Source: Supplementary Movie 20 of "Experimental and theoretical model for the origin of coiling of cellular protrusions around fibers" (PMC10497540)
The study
The authors combine computer simulations of a membrane vesicle on an adhesive fibre with live imaging of mouse muscle myoblasts (C2C12) on suspended polystyrene fibres of different size and cross-section, to study how the leading edges of cell protrusions behave on fibres.

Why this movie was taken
It belongs to a set (Movies 19-23) of cells on different fibres: round, 200, 1500 or 3000 nm in diameter, or flat ribbons made by flattening 200-nm fibres. The caption does not say which fibre type this one shows. Magenta is GFP-labelled actin; cyan is rhodamine fibronectin coating the fibres. The view appears to be a projection looking along the fibre axis, so fibres would appear as spots. The coloured dots are probably manual tracking marks; the authors tracked membrane ruffles by hand. Dual-view light-sheet microscopy; 120 frames, about 3.5 s apart, with the printed clock, read as min:s, running from 00:00 to 06:56. Scale bar 10 µm.

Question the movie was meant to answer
How do the actin-rich ruffles at the cell's edge move relative to the fibre over time?

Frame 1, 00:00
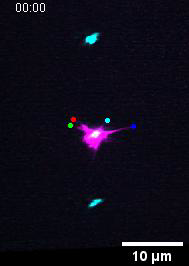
A C2C12 myoblast is gripping a suspended fibre, and we are looking along the fibre axis at its protrusion in cross-section. Fibronectin coats the fibre and gives the cell's integrins something to bind, while actin polymerising against the membrane pushes the edge outward. Myosin contraction and retrograde flow pull it back. On a flat dish these forces make ruffles that lift and fold; on a fibre, the membrane must either bend around a curved surface or project into the medium, where nothing holds it. The study's modelling and imaging ask whether such edges swing around the fibre, that is, coil.

At the start the cell is already active. GFP-actin surrounds the fibronectin signal of the central fibre, so the protrusion has probably wrapped it, though a projection could also overlay actin from different depths. Actin extends unevenly: a blunt lobe on one flank, a slender process about 4 µm long on the opposite one, and a broader mass tapering to a faint tip. The two neighbouring fibres, over 10 µm away, carry no visible actin, so these extensions appear unsupported. All three fibre sections look elongated, which could suggest ribbons, but optical blur could do the same. One frame cannot show rotation; the tracking marks set starting positions near the edges.

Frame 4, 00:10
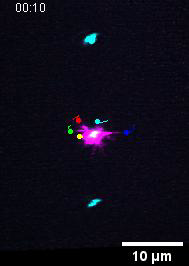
The myoblast is remodelling its unsupported edges within seconds, but they do not all turn the same way around the fibre. The slender process swings roughly 10° about the fibre, mostly in the first 7 s, then loses about 1 µm of reach as its outer end fades. Such a quick swing fits a protrusion free in the medium, pivoting from its adherent base. The later shortening probably means actin disassembly and inward pull now outpace tip assembly, though a thin sheet seen edge-on and tilting out of view could look similar.

The tracked edge beside it moves around the fibre in the opposite sense. On the far flank, the blunt lobe resolves into two prongs whose tracks diverge. The broad mass draws in and becomes blunter, leaving faint, spiky actin beyond it. Actin stays concentrated around the fibronectin-coated fibre, so the anchored core appears stable. These local, opposing motions do not yet show coherent coiling.

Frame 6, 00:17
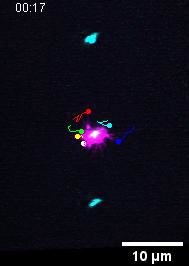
The myoblast's edges now largely swing the same way around the fibre, the first hint of shared rotation in this movie. The slender process keeps turning in its original direction by roughly another 20°, and collapses to a short, tapered spur as it goes. The edge beside it, which had been moving the opposite way, reverses to join it. Across the fibre, the upper prong of the former lobe becomes an upright stub, its track circling in that same sense.

Retraction is running alongside the swing. The lower prong is pulled in by almost 2 µm within about 3.5 s, probably because actin turnover and retrograde flow overwhelm assembly where membrane has no adhesive support. The tracked edges below it barely move, and fine actin spikes persist beneath the core, so the whole protrusion is not rotating as one body. Membrane tension might couple neighbouring ruffles, but brief agreement between independently fluctuating edges is equally plausible after only 7 s.

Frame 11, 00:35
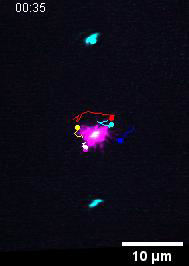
The coiling-like swing now passes to one flank, while the rest of the cell edge stalls. The upright ruffle tips over the top of the fibre in the same rotational sense as before: its visible stub shifts roughly 30° in about 7-10 s, then blunts and blends into the actin around the core. Its track sweeps farther, about 60°, and then nearly stops, so the tracked edge is probably a dim sheet barely visible here. Sweeping sideways without growing much longer suggests a free membrane fold pivoting, though actin assembling successively along the edge could look the same.

The next edge behind pushes out slightly, then follows by about 25-30°, leaving a blunt actin corner. By contrast, the slender process, now only faint streaks, and its neighbour just jitter, and the lowest edge creeps slightly the other way. The shared rotation seen earlier therefore holds only locally. The bright core stays in place, probably because integrins hold it to the fibronectin.

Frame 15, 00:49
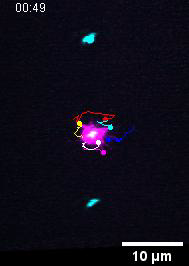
The myoblast's lowest ruffle now makes the clearest swing so far, but opposite to the earlier shared rotation. Its slow backward creep becomes a sweep of about 60-70° beneath the fibre in 14 s. The actin corner goes with it, from one side of the fibre's underside to the other, so this is real cell motion and not only tracking jitter. All three fibres drift together slightly, far too little to explain it.

The ruffle's two tracks start almost together, then part by nearly 2 µm late in the sweep, one drawn toward the core, the other out to a faint actin tip. Perhaps the fold opens or stretches as its outer edge extends while its base stays near the fibre. Pivoting or actin assembling along the edge could each carry it round.

The slender process's tracked edge retracts over 1 µm, mostly in the last 3.5 s, bringing it near the arriving ruffle. The upper edges shift only modestly, so swinging remains local and bidirectional.

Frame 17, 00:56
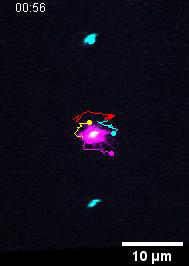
Two ruffles now converge on the flank the slender process has just vacated, so the protrusion is still not turning as one body. That process's tracked edge is pulled in by another 0.7 µm within 3.5 s and its tracking then ends, probably because retrograde flow and actin disassembly have merged it into the core.

From above, the neighbouring ruffle swings about 20° in the original shared sense. It pushes out by about 1 µm in the first half of that turn and draws back most of it in the second, and the actin point on that side shifts with it. From below, the lowest ruffle keeps turning the opposite way, but slows to 10-15° while reaching almost 1 µm farther out. Only faint actin streaks lie near it, as expected of a thin, unsupported sheet. Its inner track has ended, so the fold's base may have been absorbed.

On the opposite flank, the trailing edge swings about 35° over the fibre, and the actin corner there flattens into a bump on top.

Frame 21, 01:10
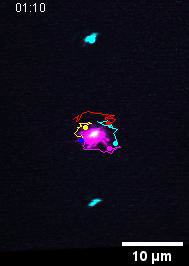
The two converging ruffles nearly meet, then neither passes the other. The upper one keeps turning in the original shared sense, about 25° in 10 s, then stalls, and the bright actin point on that flank tips downward with it. The lower ruffle first swings another 20° toward it, closing to about 1 µm in projection. It holds there briefly, then recoils within 3.5 s, losing over 1 µm of reach and falling back about 15°. Contact or shared membrane tension might have stopped them, but they may lie at different depths along the fibre, and retrograde flow could pull in an unsupported sheet without any collision.

The trailing edge also reverses, swinging back 30-40° over the last 7-10 s, while the ruffle ahead of it is drawn nearly 1 µm inward. Tracking of a new edge starts on the flank opposite the near-meeting, beside faint actin, so a new ruffle is probably forming there. Direction thus switches within single ruffles, and sustained coiling is still absent.

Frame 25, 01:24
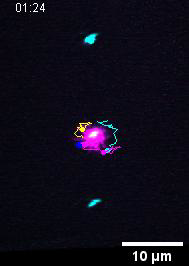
The two converging ruffles now meet in projection, and the myoblast's edge on that flank then turns in one direction, the original shared sense. The upper ruffle restarts and its track overlies the lower one's by about 7 s. Both then shift beneath the fibre, the lower edge swinging roughly 20°, mostly in the final 3.5 s. The actin point there lengthens downward, then shortens into the rounded cell body. Joining of the folds, or tension shared between them, could explain the common motion, but edges at different depths might only overlap here.

Above the fibre, the edge that was being drawn inward first steps slightly outward, then loses nearly 1.5 µm of reach in 3.5 s and its tracking ends, suggesting collapse into the cortex.

On the opposite flank, the newly tracked edge pushes out by almost 1 µm beside a small actin lobe, supporting a new ruffle. It and the edge above drift about 10-15° the other way, so the rotation remains local.

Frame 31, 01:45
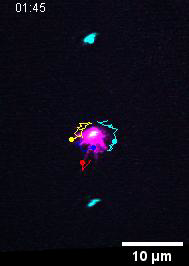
The myoblast sends a new set of actin-rich extensions into the open space beneath the fibre while its tracked side edges turn together against the original shared sense. Spiky processes splay from the core's underside and become clearest after about 10 s. The tracked edge beyond them advances nearly 2 µm in 10 s, then recoils over 1 µm in 3.5 s. Actin assembly or an unfolding sheet probably drives it out, and retrograde flow or membrane tension pulls it back where nothing anchors it.

The recently formed ruffle sweeps about 55° under the fibre, losing nearly 1 µm of reach, then stalls. The edge above it turns about 35°, then pushes out over 1.5 µm. On the opposite flank, one of the converged edges is drawn inward and its tracking ends. The survivor reverses by about 30°, mostly in the last 10 s, so the earlier common turn was brief. The new lower edge leans slightly the other way, so coordination is broader but incomplete.

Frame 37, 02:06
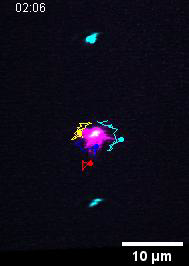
The myoblast gathers actin into one pronounced spike pointing sideways, while the other edges flutter and swinging gives way to local extension and retraction. Over the first 7-10 s, the actin corner at the lower flank gives way to a narrow point about 30° further around, against the original shared sense. The spike then keeps its direction, and the tracked edge just beyond it gains nearly 1 µm of reach while turning under 10°. Probably actin bundles or a ruffle seen edge-on stiffen this part of the edge; the corner may have pivoted, or a new spike may have assembled as the old one faded.

On the opposite flank, the extended edge is pulled in over 1 µm within 3.5 s, swings briefly in the original sense, then falls partly back. Beneath the fibre, one edge pushes out over 1 µm and recoils, and the lowest steps sideways only in the last 3.5 s as the underside processes shorten and fade. The previous broad coordination has therefore not lasted.

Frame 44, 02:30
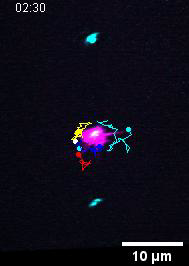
The myoblast's sideways spike now swings like a free rod: one way, then back past its starting direction. In the first 7 s it pushes out about 1.5 µm and turns roughly 18° in the original shared sense. It then reverses by almost 40°, mostly in the last 10 s. It shortens by over 1 µm mid-swing and regrows about as much within 3.5 s. The actin spike and its tracked tip turn together, favouring pivoting at the base, though replacement of the shaft during shortening remains possible. Imbalanced cortical tension at the base could drive the turn, while tip assembly and retrograde flow set its length.

Beneath the fibre, one edge jumps about 40° against the original sense by 02:20, with a small actin bulge beside it. The lowest edge swings about 30° the opposite way, toward the far flank. Tracking of two new edges starts there over only faint actin, perhaps marking new ruffles in a thin sheet. The upper edge hardly moves, so rotation remains local and reversible.

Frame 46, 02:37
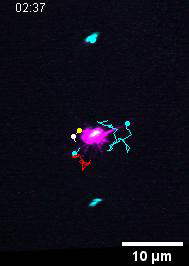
The myoblast's sideways spike keeps turning against the original shared sense, about 10° more and mostly in the last 3.5 s, while its tracked tip barely changes reach. Steady reach during the turn fits pivoting at the base better than collapse and replacement. The spike's actin base also thickens and brightens, probably as filaments gather or align there, and a shorter actin point persists below it.

On the far flank, one new ruffle turns about 14° in the original sense. Its lower neighbour pushes out just over 1 µm with almost no turn, mostly in the first 3.5 s, and the old lowest edge then shifts to overlap it. The folds may be merging, or may only overlap at different depths.

Beneath the fibre, one track ends as fine actin processes show more clearly, partly because the marks no longer cover them; they then shorten and fade, probably through retrograde flow and disassembly. The flanks still turn in opposite senses, so the cell is not coiling as a unit.

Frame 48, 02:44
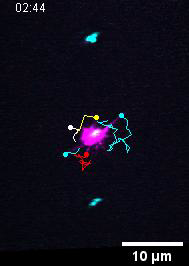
The myoblast's upper ruffle, on the flank opposite the spike, makes the fastest sweep so far: about 80° over the top of the fibre in 7 s, in the original shared sense. Its edge first moves out by nearly 1 µm, then returns to its starting reach, as a free fold flipping over might, though actin here is faint and only a small tuft rises from the core.

The spike turns the opposite way, by about 16°, mostly in the last 3.5 s. Its bright base shortens into a blunt corner while a thin stalk still points toward the tracked tip, so probably filaments are being drawn into the core as the tip holds out.

The ruffle beside the upper one turns about 20° in the original sense, then pushes out over 1 µm. Below it, a thin actin process lengthens by over 1 µm. The old lowest edge separates from this process, swinging back over 20°, which argues against the merging suggested earlier. Opposing swings continue, without whole-cell coiling.

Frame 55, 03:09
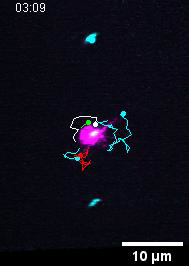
The myoblast now passes ruffles one after another over the top of the fibre, all in the original shared sense, making this its most consistent coiling-like motion so far. The leading upper ruffle turns about another 50°, draws inward and its tracking ends at 02:58 near the spike's base, perhaps as it joins the cortex. The next ruffle follows with an 80° swing, fastest at 02:55-02:58, then drops inward by about 1 µm in the last 3.5 s. A newly tracked third edge turns nearly 40° in 7 s behind it. Actin there is faint, so separate folds, or one travelling wave of assembly and retraction, could explain the sequence.

The spike's swing has stopped: its tip holds direction and reach while its base stays blunt and a faint stalk persists. Below, the lower far-flank ruffle turns about 20° the opposite way and loses nearly 1 µm. The old lowest edge briefly retracts, recovers, then swings toward it at the end. Directional motion is therefore sustained above the fibre, but not around the whole cell.

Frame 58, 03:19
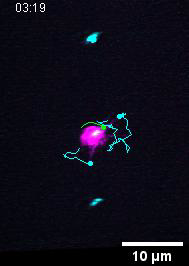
The myoblast's ruffles keep passing over the top of the fibre in the original shared sense, while its underside again turns against them, so both sets head toward the spike's flank. The third edge sweeps about 90° at little-changed reach, but not steadily: nearly 60° of it comes in the single 3.5 s step from 03:12 to 03:16. It catches the edge ahead, which turns about 45° and whose tracking then ends near the spike's base. Ending near where the leader ended suggests that folds are absorbed there, although a passing wave of actin assembly remains possible.

The spike holds until 03:16, then its tip recoils by over 0.5 µm. Its blunt actin corner has rounded off and its stalk dims, consistent with disassembly and retrograde flow.

Beneath the fibre, the old lowest edge draws inward by nearly 1 µm and its tracking ends. Its neighbour swings about 25° with little change in reach, mostly in that same step between 03:12 and 03:16. Splayed actin there gives way to one slender process pointing toward that edge, probably a bundle or a fold seen edge-on. Whole-cell coiling is still absent.

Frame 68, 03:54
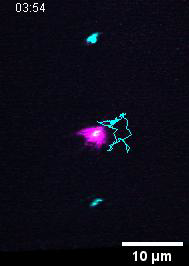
The myoblast's left flank now shows actin itself swinging: an untracked spike turns up from the lower side of the core in the original shared sense, by about 35° between 03:37 and 03:54. It keeps a reach of roughly 3.5-4 µm as it goes and ends as a tapered point. Turning while keeping its length fits a fold or bundle pivoting at its base, though new filaments could instead assemble along the edge as older ones disassemble.

Elsewhere the cell is withdrawing. The underside process loses about 2 µm of reach by 03:47, most of it between 03:26 and 03:37. It turns only slightly, becoming a short, thick stub that frays into the core as its tracking ends. Retrograde flow probably pulls its filaments in, since nothing anchors it. On the opposite flank, the old spike's tip drops inward by over 1 µm by 03:30, partly recovers, then loses another 1 µm by 03:47, so retraction wins there too. The leading fold over the top is no longer tracked, so that procession has ended. Rotation has resumed locally, on another flank.

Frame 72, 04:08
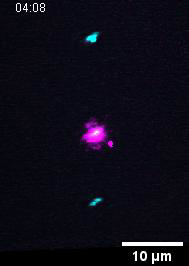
The myoblast's untracked left spike keeps circling in the original shared sense and swings up over the fibre, making this the longest turn traced by actin itself so far. It turns about 70° in 14 s, fastest around 03:58-04:01. Its reach falls from about 4 to just under 3 µm as the tapered point becomes a dimmer, broader tuft. Probably a fold first seen nearly edge-on fans open as it pivots, with retrograde flow drawing it in, although successive assembly along the edge could also move the signal.

On the opposite flank, the old spike's tip now turns the same way, by about 25° between 03:58 and 04:01, then collapses inward by about 2 µm in 3.5 s and its tracking ends, suggesting absorption into the cortex. Tracking of a new edge starts below it. The isolated bright spot there is probably its mark, not a shed piece of actin; it only jitters. The underside stub fades to a dim fringe. Two flanks briefly agree, but not the whole edge.

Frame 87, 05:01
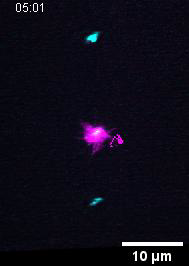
The myoblast's left flank produces a second ruffle that follows the previous one around the fibre in the original shared sense, while the rest of the edge sends out new spikes. The upper tuft gives way to faint streaks leaning past the top by 04:19, as a fold fanning over and thinning might. Behind it, an actin point reaches out sideways, then turns upward by about 40°, mostly between 04:33 and 04:43. It shortens as it turns and regrows to just over 3 µm by 05:01, so pivoting may be mixed with retraction and fresh assembly.

On the opposite flank, the tracked edge swings about 25° against that sense by 04:26, extends by almost 1 µm and holds until 04:54, then turns back by over 10°. A faint stalk joins it to the core, whose corner sharpens toward it, supporting a real protrusion. Below, actin lengthens by about 1 µm into a tapered process. Successive ruffles can therefore repeat one direction locally, without the whole protrusion coiling.

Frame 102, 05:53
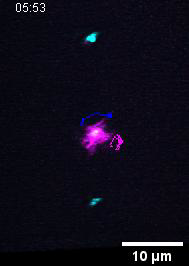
The myoblast's second left-flank ruffle now carries on over the top of the fibre in the original shared sense, a sweep of about 100° in 24 s that matches the earlier procession. It starts with a setback: by 05:29 the edge slips back about 15° and draws in, and its actin tuft blunts. It then swings forward at roughly 4° per second and gains about 1 µm of reach. Actin moves with the track, as an upright tuft at 05:43 and a tapered process angled toward the opposite flank by 05:53. Turning while lengthening suggests a pivoting fold with assembly at its tip, although new actin could have replaced the blunted tuft.

Beneath the fibre, actin turns the opposite way. The tapered process shortens, and splayed spikes give way by 05:36 to a broad lobe reaching out low on the left flank. The lobe then swings downward by roughly 35° by 05:53, against the original sense, probably as a folding sheet. On the opposite flank, the edge turns about 20° in the original sense by 05:29, holds until 05:43, then swings back, so it gains nothing. Upper and lower actin are therefore both heading toward that flank, instead of circling the fibre as one body.

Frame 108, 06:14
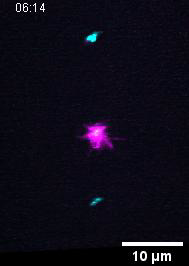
The myoblast's lower lobe sweeps beneath the fibre, the clearest turn of actin itself against the original shared sense. It moves about 70° in 21 s, from low on the left flank, past the underside, to the opposite lower flank. Its reach stays near 3.5 µm. Around 06:04-06:07 it fans into several spikes, then gathers into a tapered corner. Keeping its reach as it turns fits a free fold pivoting, though new spikes assembling ahead of older ones could look the same.

Above, the two remaining tracked edges meet in projection. The upper ruffle stalls and loses about 1.5 µm of reach by 06:00, as its tapered actin process blunts. The flank edge swings about 40° against the original sense within 3.5 s, then creeps up the fibre's upper side, losing about 2 µm overall. Folds joining or pulling on each other might explain this, but they may only overlap at different depths. Both tracks then end, probably by absorption into the cortex.

A thin spike also projects from the left flank until about 06:11. By 06:14 another reaches about 5 µm on the opposite flank, apparently gaining over 1 µm in 3.5 s. Reported filopodial extension is about 0.12-0.2 µm/s [PMC7374753], so a bundle or edge-on sheet may have swung into view. The edge still lacks coherent coiling.

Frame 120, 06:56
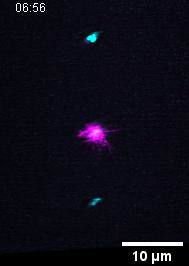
The myoblast ends the movie by replacing unsupported spikes one by one, while its core keeps its grip on the fibre. The thin spike dims in place by 06:21 and is gone by 06:28, either taken apart, drawn in or tilted out of view. A slender process beneath the core also vanishes by 06:35. Above the fibre, a faint actin tuft rises at 06:28, fans across the top in the original shared sense by 06:35 and is gone by 06:39, probably another thin fold turning over.

New actin then emerges on the spike's flank. A lower spike reaches about 4 µm by 06:42, then tips roughly 20° downward and fades. Above it, a short point grows to nearly 4 µm by 06:56, turning about 20° in the original shared sense. Their agreement might reflect a shared fold turning, but separate filament bundles assembling and decaying could look the same. The opposite flank keeps a tapered lobe that thickens and reshapes without clearly rotating.

Across this movie, long sweeps over the top of the fibre mostly ran in the original sense, while those beneath ran the other way. Together with reversals and retraction, this leaves the edge without sustained rotation as a whole.

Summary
A C2C12 myoblast protrusion held an actin-rich core on its fibronectin-coated fibre for almost seven minutes, while its edge was continually remodelled in the surrounding medium. Integrin adhesion probably anchors the core. Actin assembly probably extends the unsupported edges, while retrograde flow, disassembly and membrane tension pull them back.

Early edges moved in mixed directions, briefly turned together by 00:17, then diverged; a lower ruffle swept the opposite way, beneath the fibre, from 00:35 to about 01:03. After a broad but brief turn against the original sense by 01:45, the cell formed a sideways spike that swung both ways until 02:44. Ruffles then passed successively over the fibre until about 03:19, clockwise in this view. Retraction dominated some edges by 03:54, while left-flank actin turned clockwise until 04:08. A second left ruffle followed, with a setback, until 05:53. Beneath it, an actin lobe swept counter-clockwise by roughly 100° from 05:36 to 06:14, as the last tracked edges met in projection and drew inward. Spikes still formed and faded until 06:56, without tracks.

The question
This movie answers the question partly. Ruffles move around the fibre by intermittent swings, mixed with extension, stalling, reversal and retraction. Individual edges can sweep about 80° in 7 s (02:37-02:44), and successive edges can share a direction (02:55-03:19). Simultaneous opposite swings above and below the fibre (03:12-03:16, 05:36-05:53) and inward collapse by 06:07 show that the whole edge does not coil persistently. The clearest actin evidence is the clockwise left-flank turn (03:37-04:08) and the counter-clockwise lower lobe (05:36-06:14); many tracked edges are otherwise dim. The projection cannot separate pivoting from actin assembling along the edge, or meeting from overlap in depth. Fibre type is unstated, so this movie alone cannot show how shape affects coiling.

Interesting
First, long sweeps over the top were mostly clockwise (such as 02:37-03:19 and 05:29-05:53), but those beneath were counter-clockwise (00:35-01:03, 01:24-02:20, 05:36-06:14). Both carry edges toward the flank that bore the spike. That argues against one handed rotation and suggests a bias toward one side, perhaps from uneven adhesion, tension or flow in the chamber. Confidence is moderate for the pattern, low for its cause. Compare many cells viewed from a consistent end, and with the flow or fibre orientation reversed.

Second, three successive tracks ended close together beside the spike's base (02:58, 03:16, 03:19), and other edges ended on the same upper flank (01:20, 06:00-06:07), perhaps where folds are absorbed into the cortex. The coincidence is moderately clear, absorption uncertain. Membrane-labelled volumetric imaging could distinguish absorption from dimming, while adhesion markers could show whether the site is specialised.

Third, approaching edges stalled or drew inward (01:10, 06:00-06:07), perhaps through shared membrane tension, although the 01:24 pair turned together instead. Confidence is low because depth is hidden. Volumetric imaging with a tension reporter could test contact and coupling; locally severing one ruffle should alter its neighbour if they are mechanically linked.

